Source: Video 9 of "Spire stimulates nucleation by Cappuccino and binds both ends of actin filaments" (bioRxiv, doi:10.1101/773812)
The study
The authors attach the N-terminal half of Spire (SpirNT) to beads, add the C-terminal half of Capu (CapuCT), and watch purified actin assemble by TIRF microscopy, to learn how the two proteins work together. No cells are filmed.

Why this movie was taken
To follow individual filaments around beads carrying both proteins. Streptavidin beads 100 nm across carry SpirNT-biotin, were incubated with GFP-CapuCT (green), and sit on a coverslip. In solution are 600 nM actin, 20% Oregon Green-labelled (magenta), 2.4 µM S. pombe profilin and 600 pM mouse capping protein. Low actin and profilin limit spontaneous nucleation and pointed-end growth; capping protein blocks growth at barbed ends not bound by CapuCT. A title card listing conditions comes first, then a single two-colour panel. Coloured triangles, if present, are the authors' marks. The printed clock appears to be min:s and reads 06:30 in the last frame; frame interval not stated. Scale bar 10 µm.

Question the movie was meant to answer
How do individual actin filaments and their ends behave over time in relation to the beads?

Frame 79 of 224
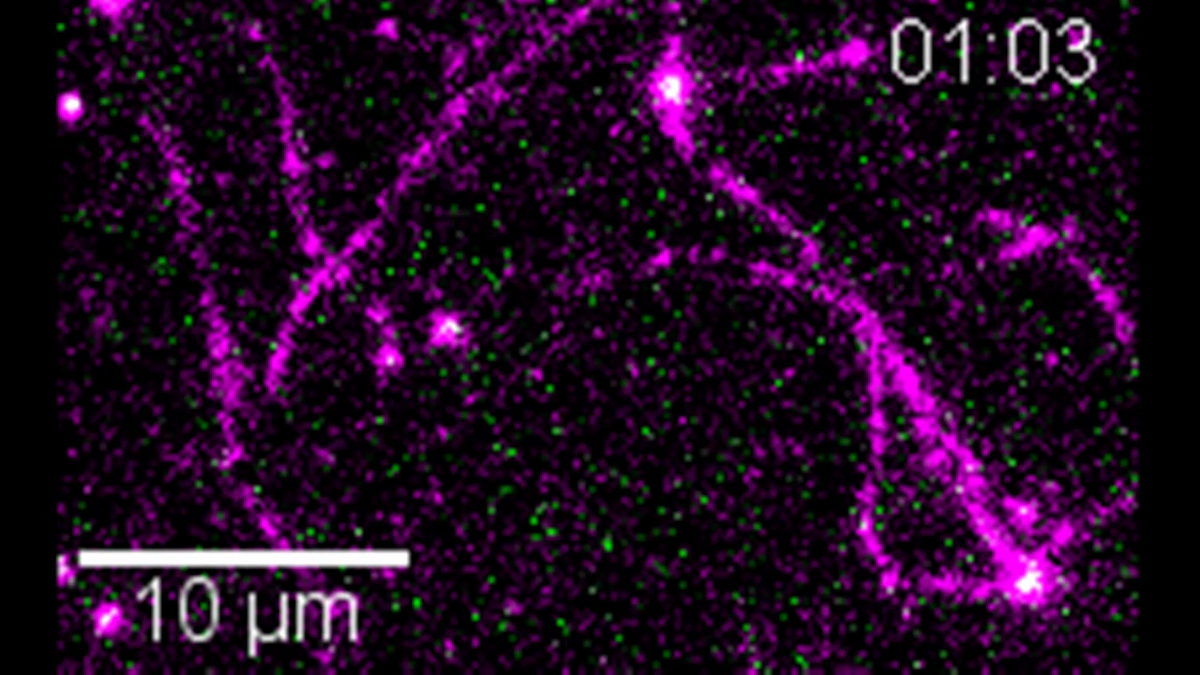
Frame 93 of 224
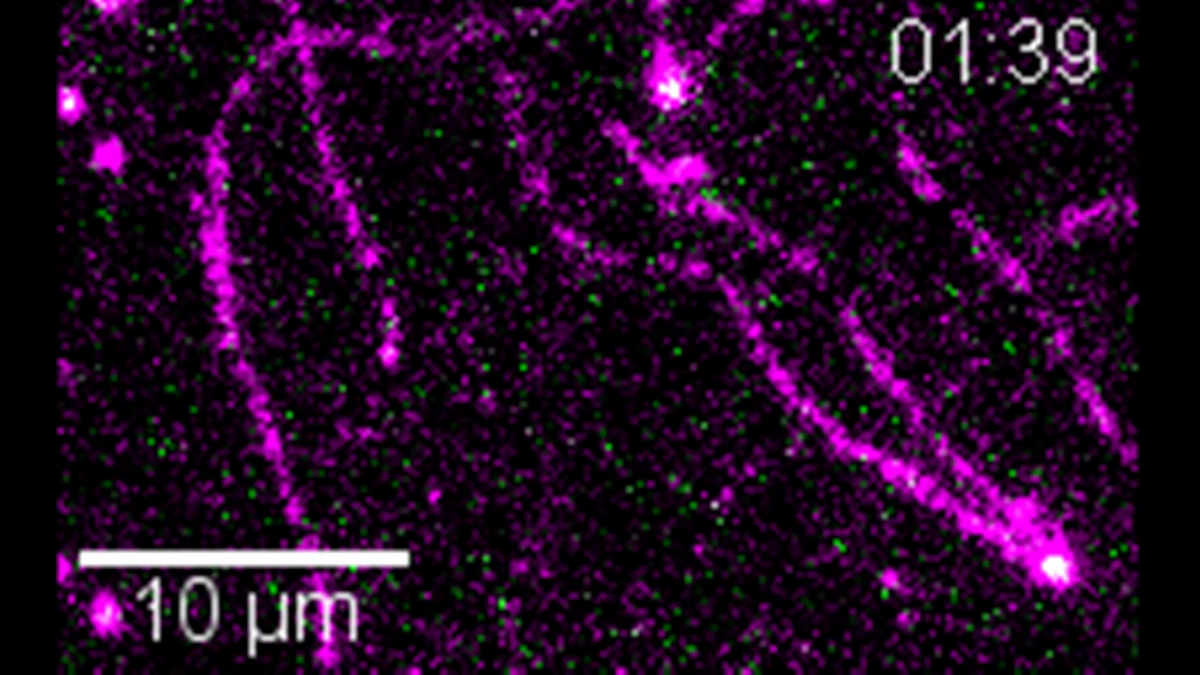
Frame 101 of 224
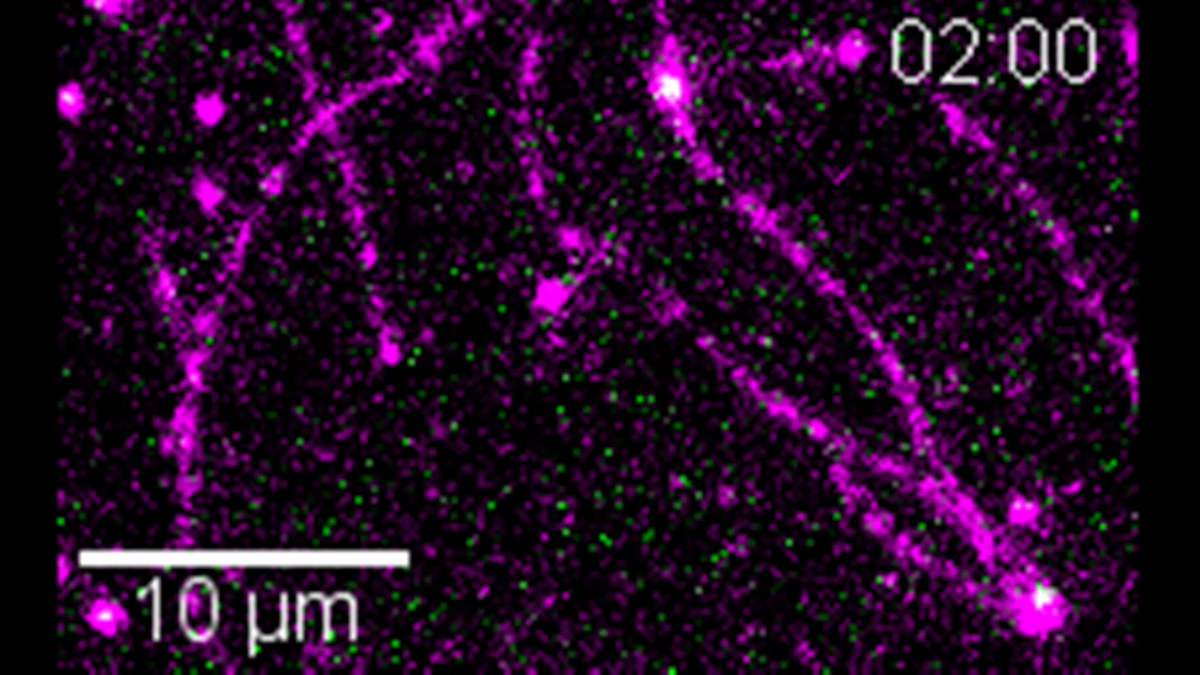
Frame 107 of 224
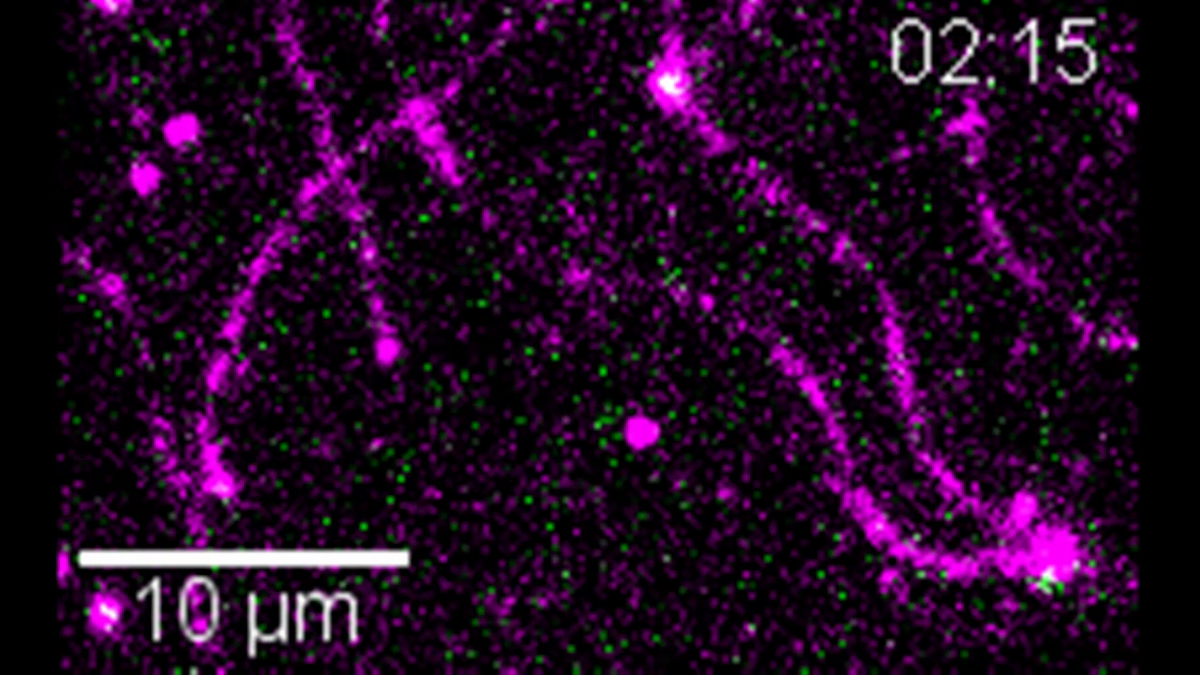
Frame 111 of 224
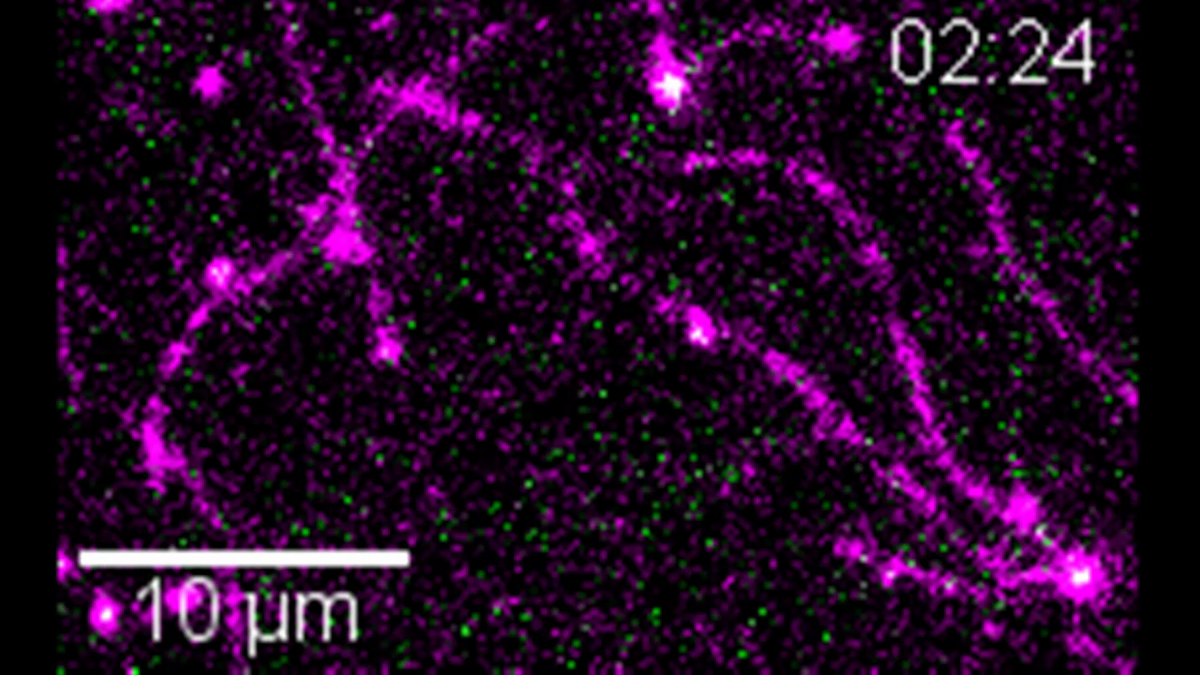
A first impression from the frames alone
Growth stops at the first, failed contact, and the stopped end is captured only about 90 s later. The end grew at about 0.09 µm/s until it met the second bead at 01:03. It was clear of the bead by 01:33, yet the length stayed near 19-20 µm while the neighbouring filament kept growing. Further brief contacts followed at 02:00-02:18, and lasting contact began at 02:39. Inference: a brief touch may remove CapuCT and leave an end that capping protein occupies, so SpirNT must wait for that end to become free. This would make touch and capture two separate steps. Chance loss of CapuCT at the same moment remains possible, as this is one filament.

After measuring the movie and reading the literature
Filament tip stops growing fast at first bead touch
In one filmed case, a growing actin filament lost its fast growth at about the time its tip first reached a neighbouring Spire-coated bead, came loose after 15 to 30 seconds, changed little in length while swinging free, and was held for good about 70 seconds after coming loose.

What cannot be decided comes first. This is one filament, its formin cannot be seen, and no other movie has the same mixture. The events are seen; their cause is untested.

The authors use the movie to show that filaments grown by the formin Capu from one Spire bead are caught by others. For the shorter marked filament they mark capture by the second bead at 2:42, and Figure 4B shows that stage. The first reader noticed that the tip had met this bead much earlier.

I traced the filament in 36 distinct images. It grew at about 33 subunits per second, then at about 5 or less. A fit that knew nothing of the bead puts the change at 66 s (95% interval 55 to 79); first visible contact is at 63 s. The tip was joined to the bead in four images from 1:03 to 1:18, lay beside it until 1:30 and was clear at 1:33. So the "failed contact" was a short hold. Touches followed at 2:00 and 2:15 to 2:18, and lasting contact began at 2:39.

Several measurements limit this. The longer neighbour also slowed, to about 0.38 of its earlier rate, without meeting that bead; the marked filament fell further, to 0.14. A third filament hardly grew with no second bead in sight. The first bead moved by about a micrometre: as measured, slow growth continues (1.6 to 7.1 subunits per second); with the shift subtracted there is none. "Stops" should read "loses fast growth".

The paper already says that formin-bound ends stop when they meet these beads and that ends released in the absence of formin regrow. Beads lacking Spire's actin-binding domains do not bind filaments (Figure S1F). What is left is one case where fast growth ended about 96 s before lasting contact. For this filament, lack of growth after the marked capture does not show that this capture stopped it.

The first reader's mechanism is the weaker part. At 600 pM, published rates give capping protein about a one in ten chance of taking a bare end within 15 s, and it should then stay for over an hour. A bare, slowly growing end fits at least as well, as does a Spire molecule carried off with the tip (about 100 s on ends for human Spire). Chance loss of the formin remains open at about 0.2.

None of five other movies shows a long free, non-growing phase after a touch; in Video 3 a tip touched one spot and was held by another bead 9 s later. I read this as a new instance of known Spire-formin exchange.

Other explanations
1. Capping protein on the released end (first reader's idea), about 0.2. For: little growth while free. Against: k+ 12.8 per µM per s at free ends gives 0.0077 per s at 600 pM, about 11% capped within 15 s and about half within the 96 s; k- 2.0e-4 per s means over an hour capped, so reopening within 80 s is about 2%. Rates come from a different assay.
2. Chance loss of CapuCT at that moment, about 0.2. If such arrests come about once per 160 s, one falls in a 15 s window about 9% of the time (my estimate from one event). The third filament suggests arrest without a second bead.
3. Shared slowing (actin depletion, bleaching, projection), about 0.15 as the main cause. L slowed to 0.38 of its rate; S fell to 0.14, so sharing explains a part, not all.
4. Bead A's movement and projection: cannot make the drop from 33 to 5 or less, but decide whether growth was zero or slow.
5. Touches at 2:00 and 2:15-2:18 as overlap without binding: not excluded; one to two images each.

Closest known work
Nearest: 10.1101/773812 (source, opened by passages; Figs 4 and S1 viewed). Same: formin-grown ends stop on meeting Spire beads, and captured ends can be released. Left as new: one case in which the stop precedes lasting capture by about 96 s and the released end does not regain fast growth.
PMC3934834 (opened by passages): Nt-Spire arrests Fmn2-driven growth, and filaments alternate fast growth with pauses; Spire off-rate 0.0101 per s. Same kind of exchange, with proteins in solution and no beads.
PMC4660058 (opened by passages): capping protein and formin (mDia1, FMNL2) share the barbed end; source of rates. No Spire.
PMC4660045 (opened by passages): capping protein can arrest and displace mDia1, and growth can resume. No Spire or bead contact.
PMC10326068: abstract only.

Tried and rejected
Green CapuCT signal at the tip: within noise (SD 8-9), so no test of its departure. Tip-to-body brightness: 0.58-1.80 before contact and 1.01-1.82 when free afterwards, no information. Subtracting bead A's shift changes slow growth to none. L scatters by over 1 µm where faint or crossing others, so its rates are rough. Using only the flattest window (93-153 s) as proof of a full stop: dropped, because the windows disagree.

